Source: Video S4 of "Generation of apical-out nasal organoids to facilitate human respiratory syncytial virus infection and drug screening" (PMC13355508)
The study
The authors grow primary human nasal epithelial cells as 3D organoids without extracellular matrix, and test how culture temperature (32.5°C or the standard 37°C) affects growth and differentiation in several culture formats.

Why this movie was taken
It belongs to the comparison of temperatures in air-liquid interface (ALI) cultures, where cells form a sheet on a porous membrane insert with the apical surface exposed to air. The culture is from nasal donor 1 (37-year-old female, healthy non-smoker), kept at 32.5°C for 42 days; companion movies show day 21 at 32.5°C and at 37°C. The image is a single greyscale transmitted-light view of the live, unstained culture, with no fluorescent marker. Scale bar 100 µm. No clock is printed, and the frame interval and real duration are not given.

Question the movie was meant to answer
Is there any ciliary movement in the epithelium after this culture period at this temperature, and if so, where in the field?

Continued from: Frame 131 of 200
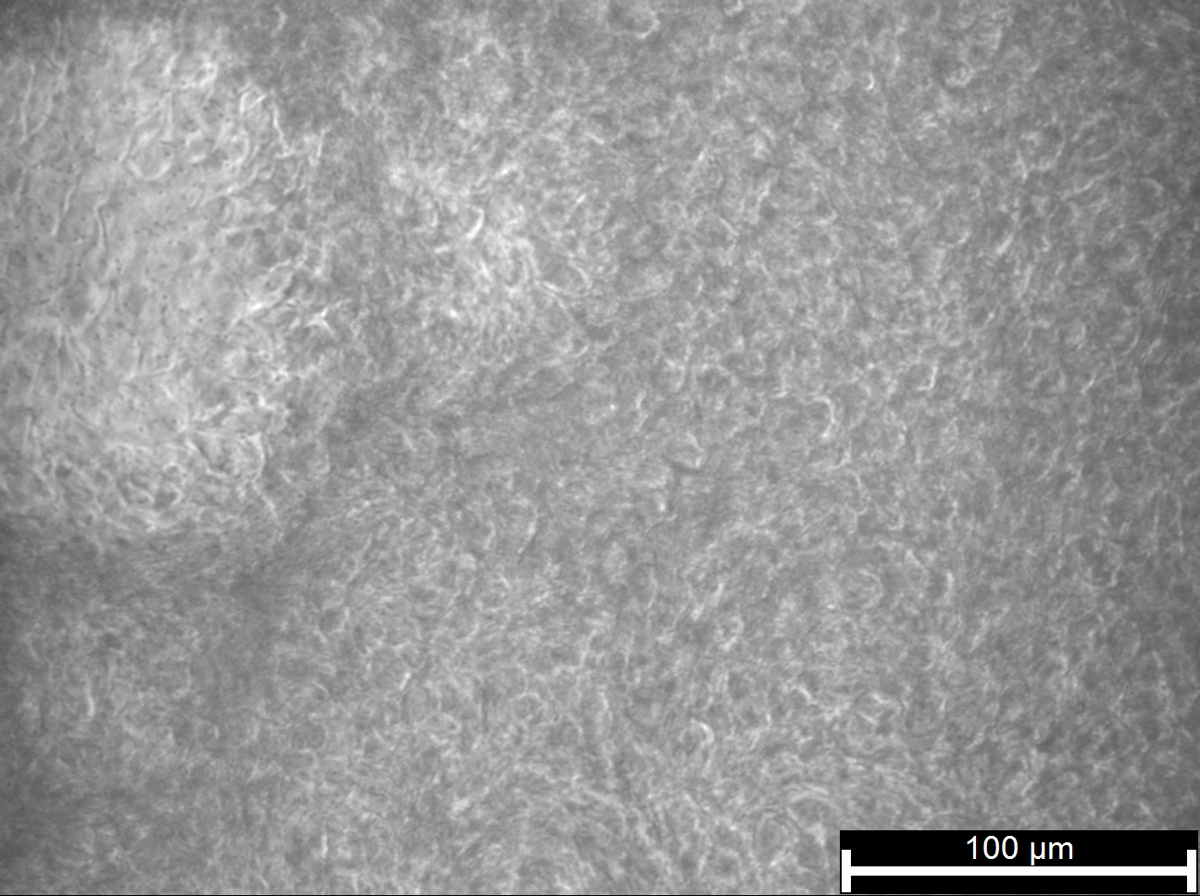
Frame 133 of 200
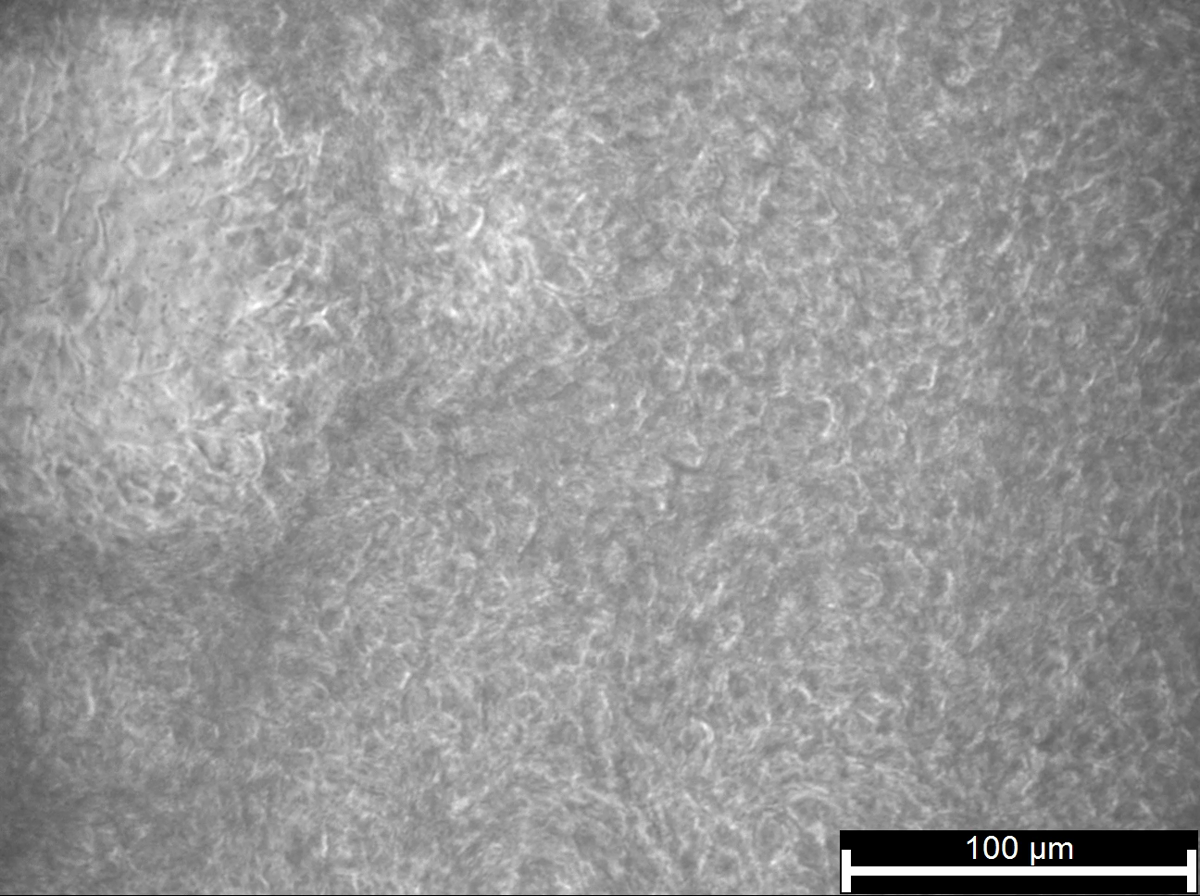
The cilia advance by only a fraction of a beat, because repeated frames leave just one new image in this pair. The outlying cell's rim hardly changes, which fits the slow part of its cycle, while a cell surface beside the crescent darkens. A quiet pair of images at one cell is therefore not evidence that its cilia have stopped, only that the pair falls where the optical signal changes little.

The active flicker remains organised in patches, one or a few cells wide, whereas camera noise is spread as fine grain over the whole sheet. This is the pattern expected when each multiciliated cell carries its cilia on its own apical surface and lies among non-ciliated or less visible neighbours.

The cell borders, the star-shaped junction and the hook near the middle stay as they were.

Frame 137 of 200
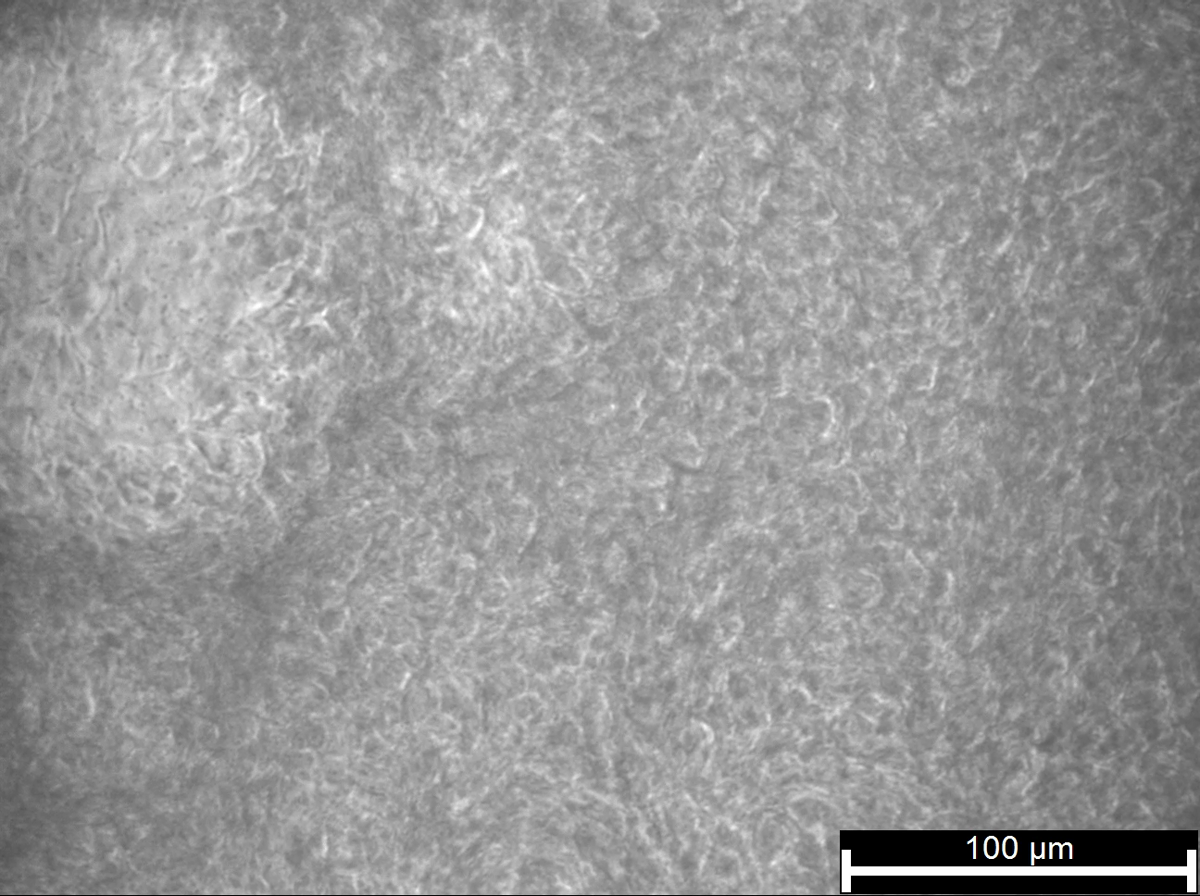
The beat turns upward at both strong sites. The outlying cell's rim brightens over frames 133 to 137 as it did a cycle earlier, and a cell surface beside the crescent goes from dark to bright over the same images. They swung in opposite directions a few frames ago and now swing together, as two oscillators with different periods should when they drift in and out of step. Cilia within one cell are coupled closely by the fluid around them, and this coupling weakens with distance, so cells some 90 µm apart can keep separate rhythms.

The small hook near the middle of the sheet keeps its outline. The brightness around it varies faintly with nearby beating, but this is not a swing of the body itself.

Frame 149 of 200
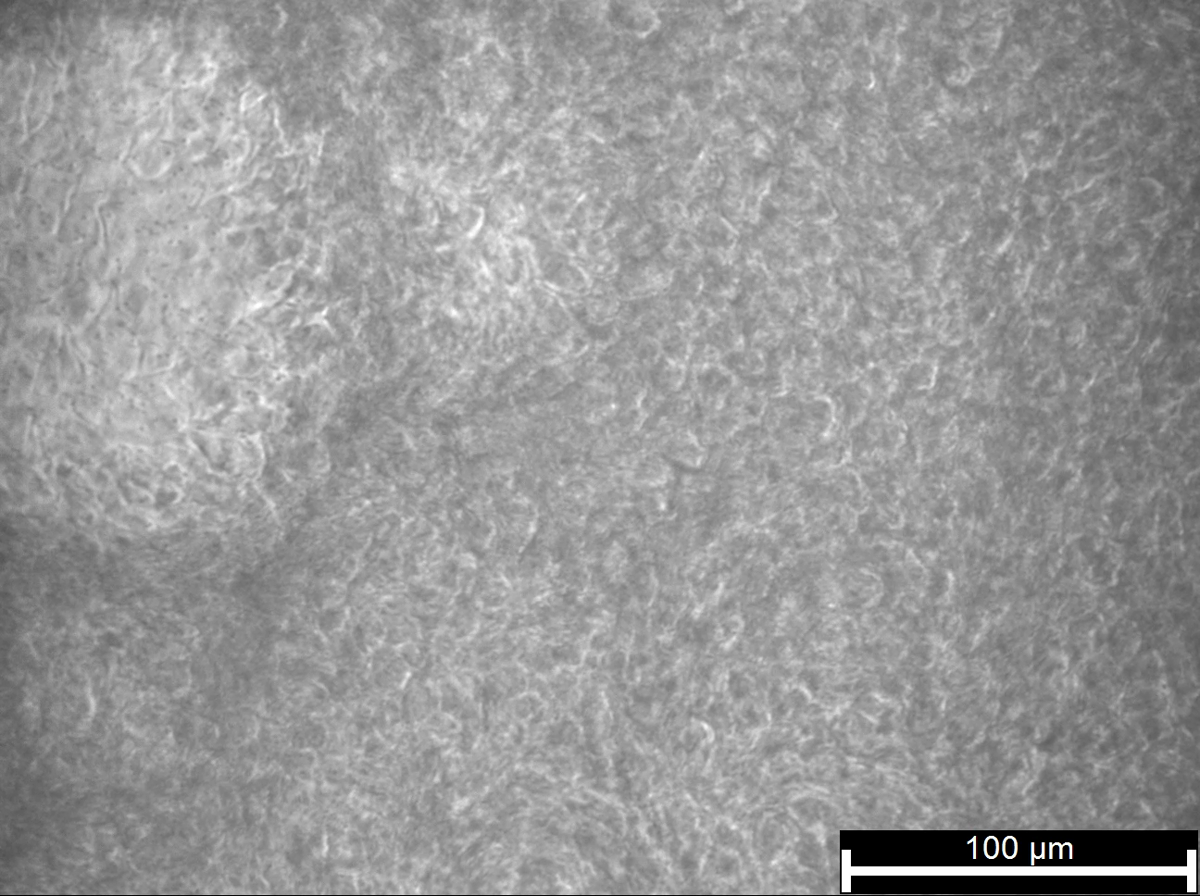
The multiciliated cells complete another beat or more over these twelve frames. The outlying cell's rim goes from bright at frame 137 to dim, back to bright near 147 and dim again at 149. A cell surface beside the crescent fits in about one and a half cycles, so the cells there beat faster, by about a quarter.

Human airway cilia are about 6-7 µm long but only about 0.25 µm thick, and in a flat ALI sheet they point along the line of sight. The beating therefore shows as a shimmering surface and rim rather than lashing hairs.

Beyond the dark band, the bent strand has arched further and its faint lower tail remains attached. Its change is slow and in one direction, which separates it from the back-and-forth strokes. The hook near the middle stays fixed.

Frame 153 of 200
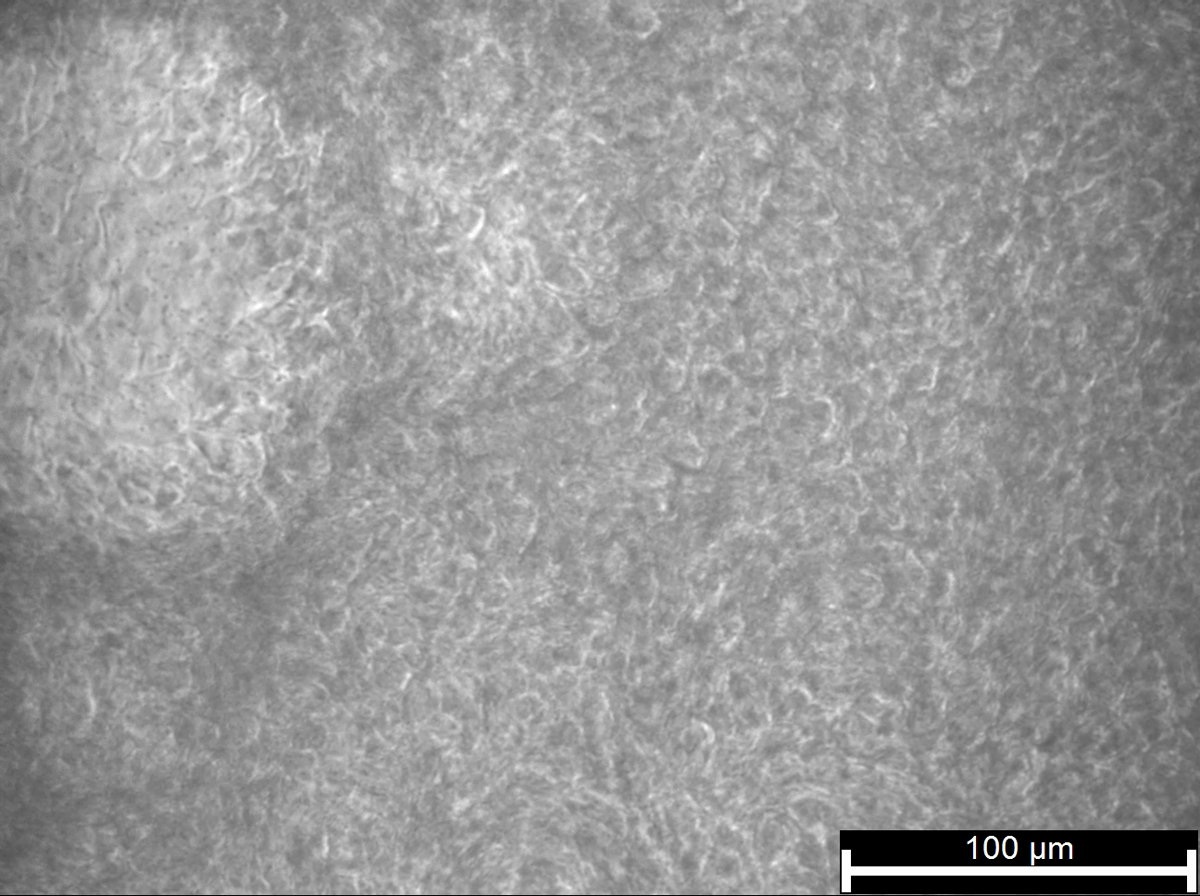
The cilia beside the crescent produce one of their larger swings, from a dark surface at frame 149 to a bright one at 153. The change forms a textured patch spanning several cells while the crescent itself keeps its shape, so a cluster of multiciliated cells is probably active there. Across the sheet, the outlying cell is in the slow part of its cycle, its rim still dim and only beginning to recover.

Adjacent ciliated cells in airway epithelium usually beat at similar rates and coordinate locally, which is how they move mucus in one direction. This patch is large enough for such cooperation, but the direction of its strokes cannot be read and no mucus moves.

The small hook near the middle holds its outline through these images, so it gives no evidence of a separate moving body.

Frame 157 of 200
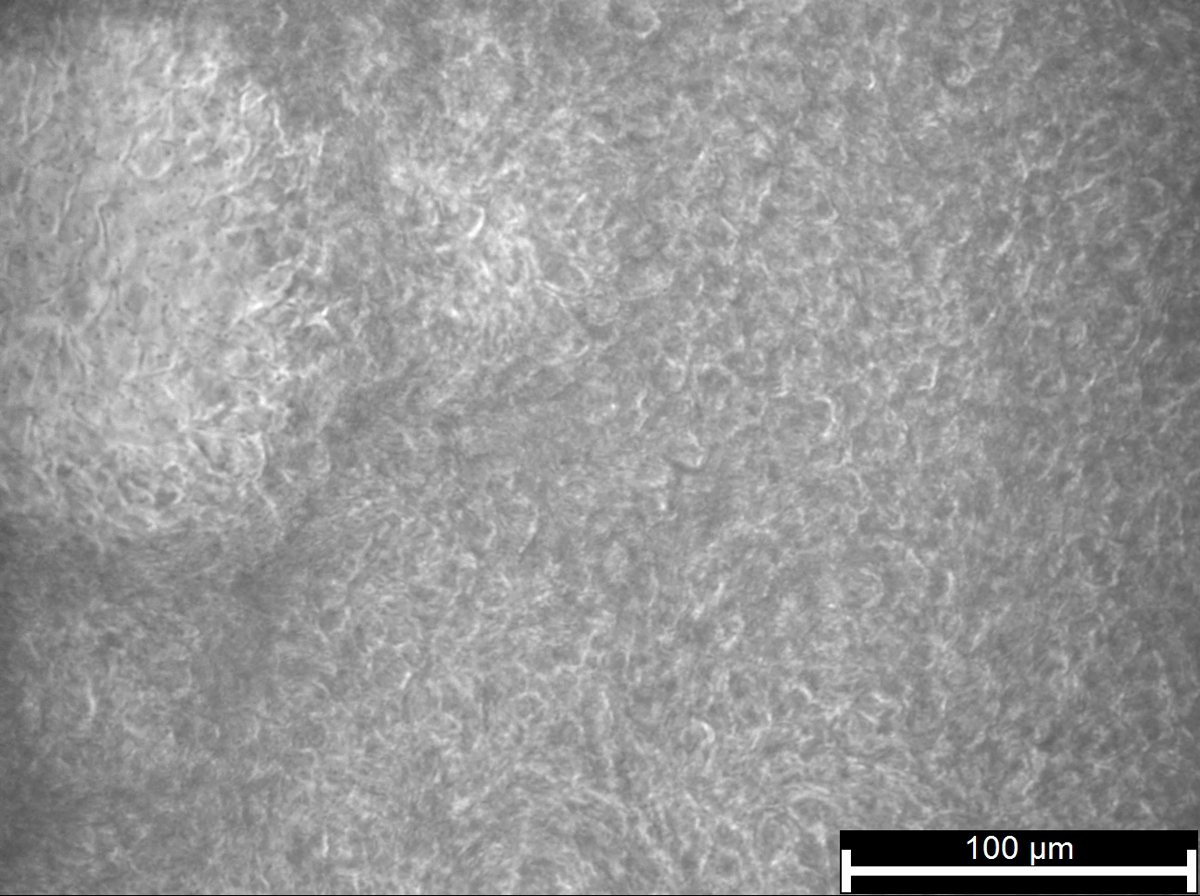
The surface beside the crescent swings back, from bright at frame 153 to dark at 157, completing the cycle begun a few frames earlier. The outlying cell's rim brightens meanwhile. The quick return to almost the same state is the mark of an oscillating surface, whereas bleb swelling, cell extrusion or a drifting mucus clump would not reset on the same schedule beat after beat.

Cells near the middle of the sheet also show a faint brightening of their edges at frame 157, part of a slower rhythm of about twelve frames. The hook-shaped outline there stays as it was, so its neighbours' cilia probably alter the light around it without bending it.

Active cells are thus spread over the sheet at several rates, with the interior of the brighter patch remaining the clear exception.

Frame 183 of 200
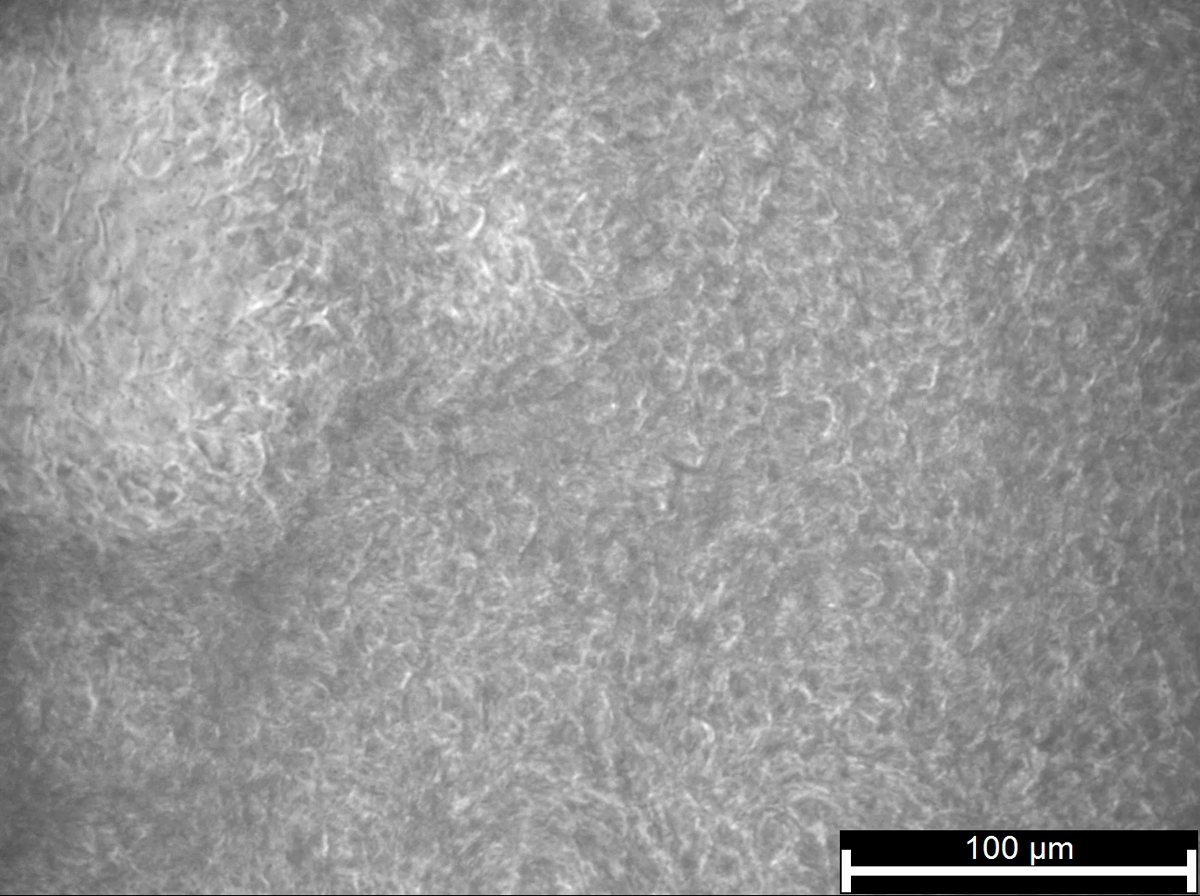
The ciliated cells keep beating over these 26 frames, with about two and a half cycles in the outlying cell and more than three beside the crescent. The rhythms have neither slowed nor merged. The whole sheet jolts slightly near frame 181, as it did near frame 91, but the cells shift together and the beats continue, so this is a movement of the insert or stage and not a response of the tissue.

Beyond the dark band, the bent strand loses its faint lower tail and kinks more sharply. It has been reshaped step by step since the start without returning, and its neighbours have hardly moved. A mucus strand or loose cell deformed by fluid or by nearby cilia is the likeliest source, though a change in focus at that one spot is possible.

The hook near the middle keeps the same open outline.

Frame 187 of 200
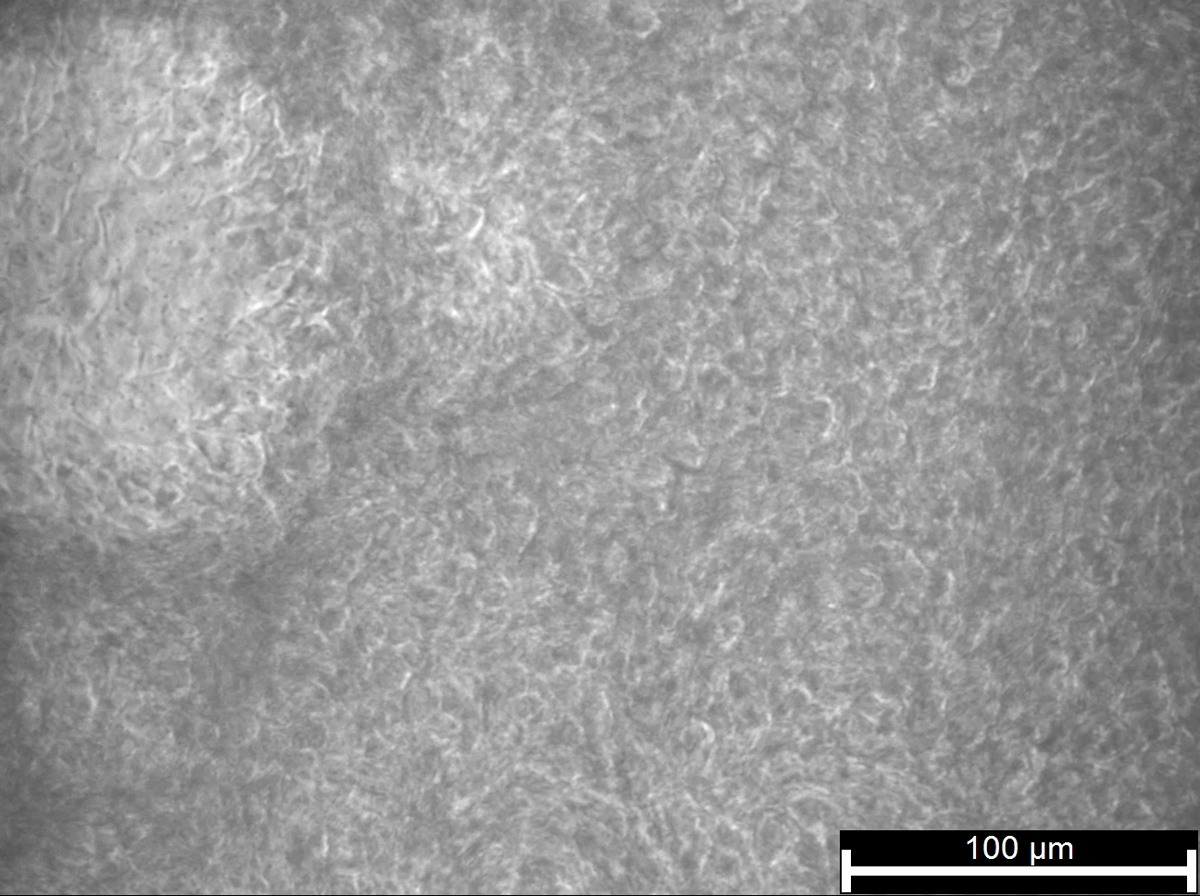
The cilia of the outlying cell go through their bright peak and begin a new cycle. The rim brightens from frame 183 to 185 and has dimmed sharply by 187, the same quick fall seen near frame 127. Beside the crescent, the surface darkens steadily over the same images.

Repeated frames mean this interval holds only three separate images, but the change at each site is where its earlier rhythm predicted. That consistency matters more than the size of any single change, since beats sampled only a few times per cycle can look like small, irregular differences when viewed a few frames at a time.

Cell borders, the star-shaped junction and the hook near the middle stay fixed.

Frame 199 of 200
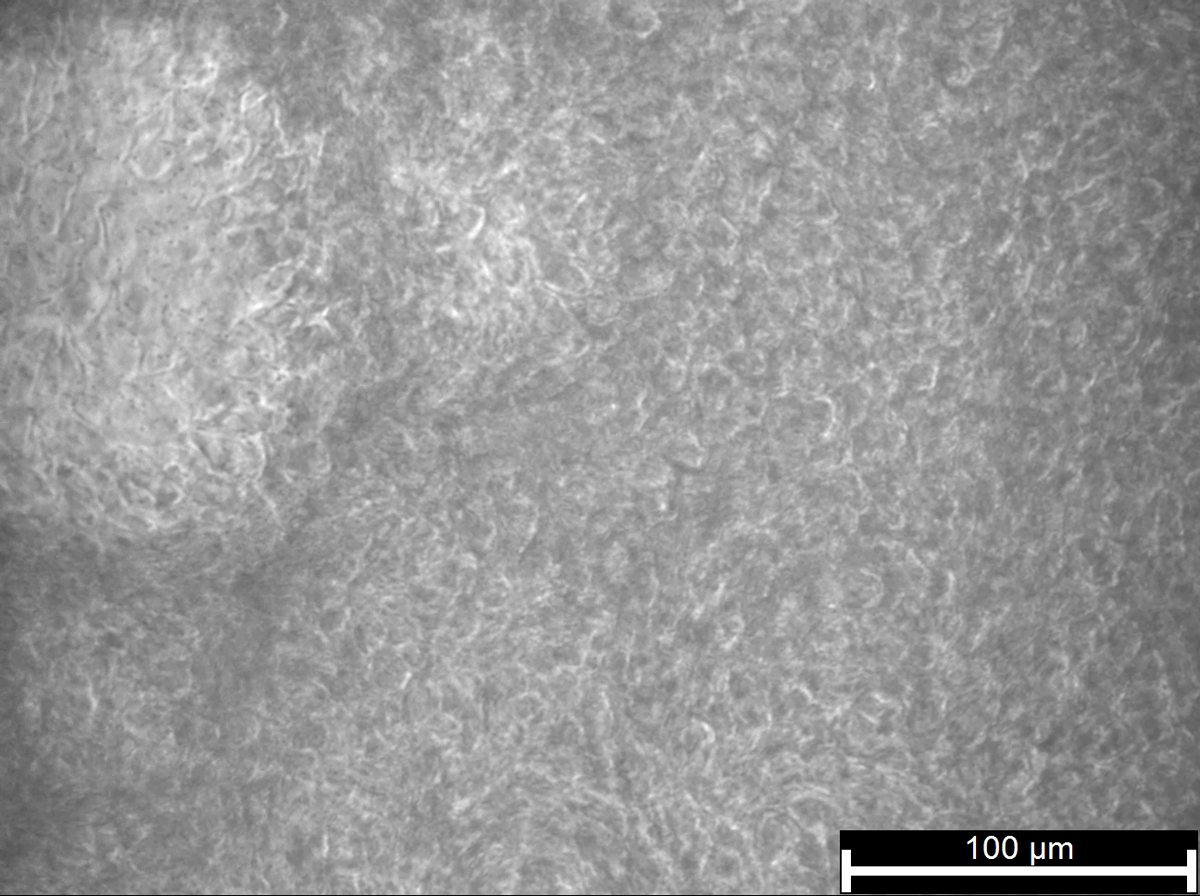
The nasal epithelium ends the movie still beating. The outlying cell's rim brightens once more near frame 195 and is dim by 199. Beside the crescent, the strongest single spot flickers less than before, but the cells around it remain active. Over the whole movie, the outlying cell makes about 19 to 20 beats, cells farther across about 16, and those beside the crescent about 25, and these differences persist throughout.

If the beats are those usual for nasal cultures, a few to over ten per second, the whole recording lasts only seconds. Migration, shedding and cell renewal are far slower, so the fixed borders do not test them.

The hook near the middle keeps its outline. No mucus is carried across the field, so the cells have active cilia but coordinated clearance is not demonstrated, and temperature effects cannot be judged from one field.

